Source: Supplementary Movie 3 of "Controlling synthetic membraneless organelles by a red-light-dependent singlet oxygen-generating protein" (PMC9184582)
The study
The authors build protein condensates in vitro from a recombinant protein, RMR (a tyrosine-rich mussel foot protein 3 domain between two disordered RGG domains), which phase-separates at room temperature. They add WSCP, a water-soluble plant chlorophyll-binding protein known to produce singlet oxygen under red light, and ask what light does to the condensates.

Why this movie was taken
It follows a single RMR condensate carrying WSCP (5 µM in the general protocol) at 23 °C under illumination at 5 mW/cm2; the methods give a red LED, 630 nm. There are no cells and no fluorescent label is mentioned; the image is a single greyscale panel, apparently transmitted light (the imaging mode is not stated). The round object near the centre of the first frame is the condensate. Playback is 7 times real speed; no clock is printed, and the frame interval and the moment the light was switched on relative to the first frame are not stated. Scale bar 1 µm.

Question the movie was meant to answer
Does the appearance of an RMR/WSCP condensate change during illumination, and if so, how and when?

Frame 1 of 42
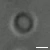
The condensate is a protein-rich droplet that RMR forms by separating from the surrounding dilute solution. Its disordered RGG domains and tyrosine-rich mussel-foot domain probably hold together through many weak, reversible contacts, such as arginine-tyrosine cation-π pairing. In comparable RGG condensates these bonds break and re-form constantly, so the droplet behaves as a liquid, exchanges molecules with its surroundings and is rounded by surface tension.

WSCP adds a light-driven input. Its bound chlorophyll absorbs red light and passes energy to dissolved oxygen, making singlet oxygen. That molecule is short-lived and acts within a fraction of a micrometre, so RMR would be a close target if WSCP sits inside the droplet, which this unlabelled image cannot show. Oxidised tyrosines could crosslink the network or alter its affinity for water; the experiment asks whether the droplet's structure changes as a result.

For now the condensate is a single compact body, about 1.6 to 1.8 µm across and slightly oval, with an even interior that shows no distinct internal compartment. The dark rim and pale halo probably reflect the refractive-index step between protein-rich and dilute phases, rather than a shell or a hollow core. Illumination may already have begun, so this is a starting reference, not a confirmed dark state.

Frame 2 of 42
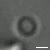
The condensate has moved but not restructured: it has shifted by roughly 0.4 µm while staying a single compact body of nearly the same size, about 1.6 by 1.8 µm, with an even interior. A droplet this small is jostled by water molecules, and free diffusion in water could carry it this far in well under a second. Flow, rocking on a loose attachment or stage movement would do the same, and one step cannot separate them, so whether the droplet is suspended or held at the glass is open.

A second, strongly refracting body has come into view beside it. It may be another RMR condensate, perhaps larger or at a different height, but too little of it shows to identify. The two remain separate, so there is no evidence of fusion.

The rim is about as sharp as before. Any oxidation of RMR by singlet oxygen, if under way, has not yet visibly altered the droplet's internal organisation.

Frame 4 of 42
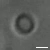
The condensate remains one intact, slightly oval droplet about 1.6 by 1.8 µm, with no distinct compartment inside, so it gives no visible sign of a light-driven change yet. Its rim has sharpened and its pale centre looks a little broader and flatter, but a small change in height relative to the focal plane would do the same, and there is no measurable swelling or shrinkage.

The neighbouring body has gone without fusing. It left while the condensate stayed almost in place, so the two were moving independently and were not firmly stuck to each other. Only afterwards did the condensate move about 0.3 µm, back along the line of its first shift and most of the way to where it began. A return along the same line hints at rocking about a point of attachment, or movement of the stage, more than at random jostling, though two moves are few.

The oval keeps a similar tilt throughout. A liquid droplet should relax to a sphere, so this may be slight optical distortion, though a real deformation cannot be excluded.

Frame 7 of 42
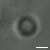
The condensate is still one intact phase-separated droplet, with no visible response to light. It remains about 1.6 by 1.75 µm, so RMR has not measurably swollen with water or been lost to the dilute phase. The rim and pale centre shift slightly between frames without a lasting trend; in one frame the whole rim loses contrast together and then partly recovers, which favours a change in focus over internal rearrangement.

The droplet has moved by about 0.3 µm in uneven steps, one of them almost nil, along the same line as its earlier shifts, and it is now back where it was in frames 2 and 3. That is back-and-forth movement rather than steady drift or flow. It suggests a droplet held loosely and rocking, or a slightly unsteady stage, more than free thermal wandering. Its oval keeps the same tilt while it moves. A free body this size would reorient within seconds, so attachment or optical distortion is more likely than a freely tumbling, rigid oval.

Singlet oxygen could already be oxidising RMR: early chemical changes need not alter refractive index enough to show here.

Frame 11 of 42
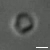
The condensate is now losing its uniform, liquid-like form, the first change that looks like restructuring. Over the last three frames its boundary becomes progressively uneven: one lower flank flattens and refracts more strongly, while the neighbouring stretches of rim thin or fade, leaving an angular outline, and the interior beside the flank grows slightly paler. Overall size changes little, so RMR is probably being rearranged rather than lost in bulk.

Surface tension should round a uniform liquid droplet, as it does in other RGG condensates [PMC6065366], so a flat face that builds up and persists suggests that part of the droplet has become denser or stiffer, or that a more watery region is forming beside it. Singlet oxygen from WSCP could cause this by oxidising or crosslinking tyrosines, but the movie shows no chemistry and has no dark control. Focus alone should alter the rim more evenly; rotation of an already uneven droplet remains possible.

Another body passed nearby in a single frame without touching, and the distortion kept growing after it left, so collision or fusion is an unlikely cause.

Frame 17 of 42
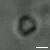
The condensate keeps its deformed, angular shape instead of relaxing to a round droplet. The flat lower flank is present in all these frames and refracts most strongly around frames 14 and 15, about a fifth more than in frame 11, before easing again, so the deformation has not clearly advanced by the end. Overall size stays at about 1.5 by 1.75 µm, with no sign of net swelling or dissolution. A liquid droplet should round up in time; persistence fits a stiffened, partly gelled RMR network, or a watery region pressing against denser protein. Singlet-oxygen crosslinking remains a guess.

The rim's strength and the centre's brightness rise and fall. The rim is most even in frames 12 and 17, the two frames in which the condensate sits farthest along its small back-and-forth path, so part of the variation is probably tilt or height, not lasting protein loss. The pale centre alone does not demonstrate a vacuole.

The flat face keeps its orientation as the condensate shifts along one line, which suggests attachment, though directional optics could mimic it. Other bodies pass without visible fusion, and the shape persists regardless.

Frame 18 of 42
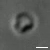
The condensate has become more lopsided: contrast is now concentrated at the flat lower flank, which forms a short, thick, very strongly refracting band with a slight inward bend. The rest of the rim weakens, with a faint gap beside one end of the band, and the interior brightens. Outer size is nearly unchanged at about 1.5 by 1.75 µm, so RMR shows no sign of bulk loss or swelling.

One reading is that RMR is distributed unevenly, with a dense or stiffened region along that flank and a more dilute, water-rich region next to it. Singlet-oxygen damage to tyrosines could drive such demixing, but that is a guess. The faint gap need not be a break in the surface.

The condensate also moved about 0.3 µm, and tilt or a height change may exaggerate the contrast, since the rim has faded and recovered before. The same flank has stood out since the first distortion, though, which favours a real asymmetry. Whether this stronger contrast lasts must be seen in later frames.

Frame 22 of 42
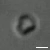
The condensate holds its lopsided organisation: the strongly refracting flank persists in every frame, so it was not a one-frame flicker. This strengthens the case for a real asymmetry, with RMR probably denser or stiffer along that side, though a lasting tilt or oblique optics could still exaggerate it. A fully fluid droplet should have evened out unless something maintained the difference, such as gelation, a watery pocket beside the band or continuing photochemistry. The frames cannot separate these.

The flank is not frozen. Its inward bend straightens and its contrast eases slightly, while the rim beside it fills in, closing the faint gap seen before. That gap was therefore not a lasting opening in the surface. The opposite upper rim stays thin, and the pale interior still has no sharp boundary of its own that would identify a vacuole.

Size remains about 1.55 by 1.75 µm, with no net swelling or dissolution. The condensate shifts only about 0.2 µm, without turning.

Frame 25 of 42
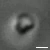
The condensate keeps its asymmetric organisation through the next two frames, with the dense-looking flank still in place, so whatever prevents RMR from evening out is still acting. A partly gelled network or a watery pocket beside the flank remain the likeliest explanations.

In the last frame the strongly refracting band abruptly thickens and extends around the adjoining lower corner, making a bent, cup-like profile. The side rim above it fades and the interior brightens. RMR may be gathering along this side as a more dilute region grows opposite, but a broad, diffuse glow appears around the condensate in that same frame, probably from another body passing out of focus. Light bent by that body could create much of this contrast, so the sudden change is not yet good evidence of restructuring.

Outer size stays close to 1.5 by 1.8 µm and the condensate shifts only about 0.1 µm, with no visible fusion, rupture or bulk loss of protein. If the cup shape is real, it should outlast the glow.

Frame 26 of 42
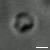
The cup-like profile did not outlast the glow, so it was probably not a redistribution of RMR. With the diffuse light gone, the thickening around the lower corner has disappeared, the side rim has filled back in and the interior has dimmed. Light bent by the passing body, perhaps with a small tilt or height change, explains such a quick reversal better than protein gathering along that side and then spreading out again.

The asymmetry itself remains. The same lower flank still refracts most strongly, now as a short, compact band with a slight inward bend, and it is at least as pronounced without the glow. That supports a lasting difference within the condensate: a denser or partly gelled RMR region, or a watery pocket beside it. Singlet-oxygen crosslinking remains a guess.

The outer size is still about 1.55 by 1.7 µm, so the condensate shows no net swelling or dissolution, and the pale interior has no sharp boundary of its own that would mark a vacuole.

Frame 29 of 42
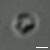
The condensate settles into a steady lopsided state. Its upper outer rim, on the side above the dense-looking flank, fades and its interior brightens in one step, and both then hold for three frames while the flank stays the most strongly refracting part. The surroundings are now nearly clear of other bodies, so stray light from a neighbour cannot account for the asymmetry. Frame 26 still had one at its edge, so that body's departure may have contributed to the step.

A pale, less refractive interior pressed against a dense flank fits RMR thinning out locally as a water-rich pocket forms, probably with a gelled network keeping the two from remixing. However, the pale area still has no closed boundary, and a lasting tilt or focus shift could look similar. The flank's inward bend has eased again, so that detail is not a fixed feature.

Outer size remains about 1.55 by 1.75 µm, so any redistribution is internal, without measurable swelling or dissolution.

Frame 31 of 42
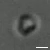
The condensate's asymmetry now extends beyond one flank. The gap between the side rim and the strongly refracting flank fills in over two successive frames, leaving a continuous C-shaped band around a pale interior, with the upper outer rim still faint. If this reflects composition, RMR is concentrated along most of the edge while a more dilute, water-rich region lies off-centre, near the faint side. That fits internal demixing held in place by a stiff network, though the pale area is still not enclosed by a boundary of its own.

The flank itself loses about a fifth of its contrast in the last frame, just as the side rim strengthens and the condensate shifts by about 0.15 µm. The coincidence of all three suggests that tilt or a height change accounts for much of it. No neighbour is visible nearby, so a bent profile can arise without stray light; frame 26's explanation of the earlier cup is therefore less secure.

Outer size stays near 1.5 by 1.8 µm, with no measurable swelling or bulk loss.

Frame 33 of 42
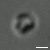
The condensate's C-shaped band did not last, so it was probably not a stable shell of concentrated RMR; frame 31's reading of protein gathered along most of the edge is weakened. Over two frames the side rim fades and separates from the lower flank, which sharpens into a short, thick bar, leaving three strongly refracting patches: flank, side and upper cap.

The gap reopens at about the same corner as in earlier frames. That suggests a fixed weak spot, perhaps more dilute RMR between stiffer regions, whose visibility varies with tilt or height. Repeated flow of RMR into and out of the corner is less likely if the network is partly gelled. The condensate moves about 0.2 µm meanwhile, and no neighbour is near.

The pale interior now lies along the flank, fitting a water-rich pocket, but it still has no closed boundary. Size stays near 1.5 by 1.75 µm, without net swelling or dissolution.

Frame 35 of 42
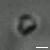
The condensate keeps the same underlying plan, a strongly refracting flank beside a pale interior and a faint upper outer rim, while the weak corner between flank and side rim closes again. The side rim first strengthens slightly toward the upper cap with the corner still open; one frame later the corner fills in and the C-shaped band returns.

This corner has now opened and closed repeatedly in the same place, and it closes as the condensate shifts about 0.15 µm back to where it sat in frame 31. RMR streaming in and out would need a fluid corner within a droplet whose asymmetry otherwise persists, so a fixed, partly gelled architecture seen at varying tilt or height is more likely. Diffuse shading, probably from another body out of focus, appears with the closure and may add to it, as in frame 25, but the side rim had begun strengthening beforehand.

The pale interior dims a little and still lacks a closed boundary, so a water-rich pocket remains unproven. Size stays near 1.5 by 1.75 µm, with no net swelling or dissolution.

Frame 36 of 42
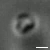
The condensate returns to its three-patch form (flank, side and upper cap) in a single step, so the closed C-shape of frame 35 was again short-lived. The side rim fades most and the weak corner reopens where it did before, while the flank stays strongly refracting, with a slight inward bend. The condensate moves back by about 0.2 µm in the same step, and the pale interior and outer halo brighten together, which points to a change in height or tilt more than to RMR leaving the rim. A fixed, partly gelled architecture still explains this best.

Diffuse shading, probably from a body out of focus, is now stronger and lies below the flank, yet the corner is open. Frame 35's suggestion that such shading helps close the corner is therefore weakened, though its position has changed too.

The pale interior runs along the flank toward the open corner without a closed boundary, so a vacuole remains unproven. The outline still measures about 1.5 by 1.8 µm, with no evidence of protein loss.

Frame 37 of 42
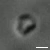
The condensate's edge becomes more continuous again, while the dense-looking flank persists. The side rim reconnects with the upper cap, and the upper outer rim, faint for many frames, darkens enough to link the cap to the flank. The weak corner is only partly filled. RMR therefore probably remains along the outer rim, and its earlier fading need not have meant local thinning.

The pale interior is now almost surrounded, which fits a water-rich pocket inside a denser RMR network better than the open C-shape did. However, this is one frame, and the bright interior and halo both dim slightly, so a change in height or tilt could produce the same continuity. A vacuole remains unproven.

The shading below the flank has largely cleared, yet the flank is just as strong and straighter, so that neighbour did not create the asymmetry. The condensate moves about 0.15 µm without clearly turning and stays near 1.5 by 1.75 µm, with no net swelling or dissolution.

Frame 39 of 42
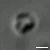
The condensate's nearly continuous edge holds for one more frame and then breaks up, so frame 37's support for an enclosed water-rich pocket is weakened. While the condensate stays almost still, the side rim first strengthens and almost joins the flank, and the pale interior dims. In the next step the side rim shrinks to a separate patch, detached from the upper cap, and the upper outer rim fades again.

The flank does the opposite, becoming thicker and much more strongly refracting, with its inner face bulging into the pale interior. RMR could be compacting there, but the simultaneous loss of contrast elsewhere and a shift of about 0.15 µm in that same step fit tilt or a height change better than rapid protein transport. The three-patch form has now returned several times in the same arrangement, which favours a persistent, probably partly gelled architecture.

Outer size stays near 1.5 by 1.75 µm, with no net swelling or dissolution.

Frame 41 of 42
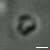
The condensate keeps its persistent asymmetry, and its C-shaped form returns. In the first step, with almost no movement, only the link between side rim and upper cap strengthens a little, while the corner beside the flank stays open. In the second, the side rim thickens, the corner largely fills, and the flank thins and loses about a fifth of its contrast. This trade-off comes with a shift of about 0.2 µm toward the position held in frames 31 and 35, when the C-shape also appeared. That fits a fixed, probably partly gelled RMR architecture seen at a recurring tilt or height better than protein moving from flank to side.

Another body is nearer while the corner is still open and farther away when it fills, so its stray light is an unlikely cause.

The pale interior is now bordered on most sides, but its upper outer edge remains faint, so an enclosed water-rich pocket is still unproven. Size stays near 1.5 by 1.75 µm, with no net swelling, dissolution or fusion.

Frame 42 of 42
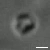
The condensate ends the movie lopsided, back in its three-patch form, so the closed C-shape of frame 41 was again brief. The side rim fades to a small, weak patch and the corner beside the flank reopens, while the flank becomes more compact and thicker in its middle. The halo brightens mainly outside the fading side rim, yet the interior dims slightly. Uniform defocus should not do this, so a tilt or stray light is more likely than RMR leaving that edge, especially with a return shift of about 0.15 µm.

Across the movie, a compact, even droplet became angular around frames 8 to 11 and never recovered its even form. Its long axis did not change, and its short axis, which runs across the flattened flank, narrowed only from about 1.61 to 1.52 µm. That fits internal rearrangement of RMR, probably with partial gelation. Singlet-oxygen crosslinking is plausible but untested here without a dark control. The pale interior is still open at its upper outer edge, so a water-filled vacuole remains unproven.

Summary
RMR condenses into a protein-rich droplet, probably through many weak, reversible contacts that normally keep it fluid and rounded. WSCP makes singlet oxygen under red light [PMC5548782], which could oxidise or crosslink RMR's tyrosines and stiffen the droplet; that chemistry is not visible here. Only frame numbers can serve as times, because the frame interval and light onset are not stated.

In frames 1 to 7 the condensate stays compact, slightly oval and even inside. Between frames 8 and 11 its outline becomes angular, one lower flank flattens and the interior begins to pale. The shape persists to frame 17, and from frame 18 that flank is a strongly refracting band beside a clearly paler interior. The upper outer rim weakens gradually from about frame 8 and is faint, with brief recoveries, from about frame 27. From frame 31 the condensate alternates between a C-shaped band and three separate patches, probably one architecture seen at varying tilt or height. It ends lopsided, about 1.5 by 1.75 µm, without visible fusion, rupture, net swelling or dissolution; only its short axis has narrowed, by about 0.1 µm.

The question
The movie answers this partly. The condensate's appearance does change: an even droplet (frame 1) becomes angular between frames 8 and 11, stays so (frame 17), then becomes strongly lopsided (frames 18, 26, 36 and 42) and never regains its even form. The change is mostly internal, since outer size hardly alters. This fits RMR rearranging, probably with partial gelation or a water-rich pocket, but no closed vacuole boundary is seen, and tilt or focus shapes many details.

By itself the movie cannot show that light is the cause: it has one condensate, no dark or WSCP-free control and no known light onset. The paper's other movies make light the likelier cause. An RMR/WSCP condensate with no stated illumination (Supplementary Movie 2) keeps a round, fairly even rim for the 38 frames in which it can be followed. In Supplementary Movie 4, at 5 µM WSCP, a laser-irradiated condensate breaks into strongly refracting patches within about 30 frames and later holds a nearly fixed pattern, while its neighbour keeps a ringed form; the authors call this a liquid-to-solid transition. None of these movies tests singlet oxygen itself.

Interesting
The condensate moves back and forth along one line and never wanders off: its mean squared displacement only about doubles between 1 and 30 frames, whereas the Movie 2 droplet's grows more than sixtyfold. The flank also keeps its orientation. The condensate is probably held at the glass, either rocking or carried by an unsteady stage. Confidence is moderate that it is not freely diffusing, unless the clip was cropped to follow it, and low for the cause. A fixed bead in the same field and a non-stick surface would separate these.

The asymmetry develops at nearly constant size. RMR may demix and gel internally rather than dissolve or take up much water. Confidence is moderate for projected size, low for the mechanism, because height is unseen. Labelled RMR with three-dimensional imaging, plus photobleaching recovery in flank and interior, would test it.

The corner beside the flank appears to open and close repeatedly in one place (frames 31 to 42). It tends to fill, and the flank to weaken, when the condensate sits at one end of its path, so a fixed, softer or more dilute seam revealed by tilt is more likely than moving RMR. I am fairly sure the pattern recurs and that it follows position, less sure why. Fast focal stacks of a tethered condensate, with a singlet-oxygen quencher and dark controls, would help.

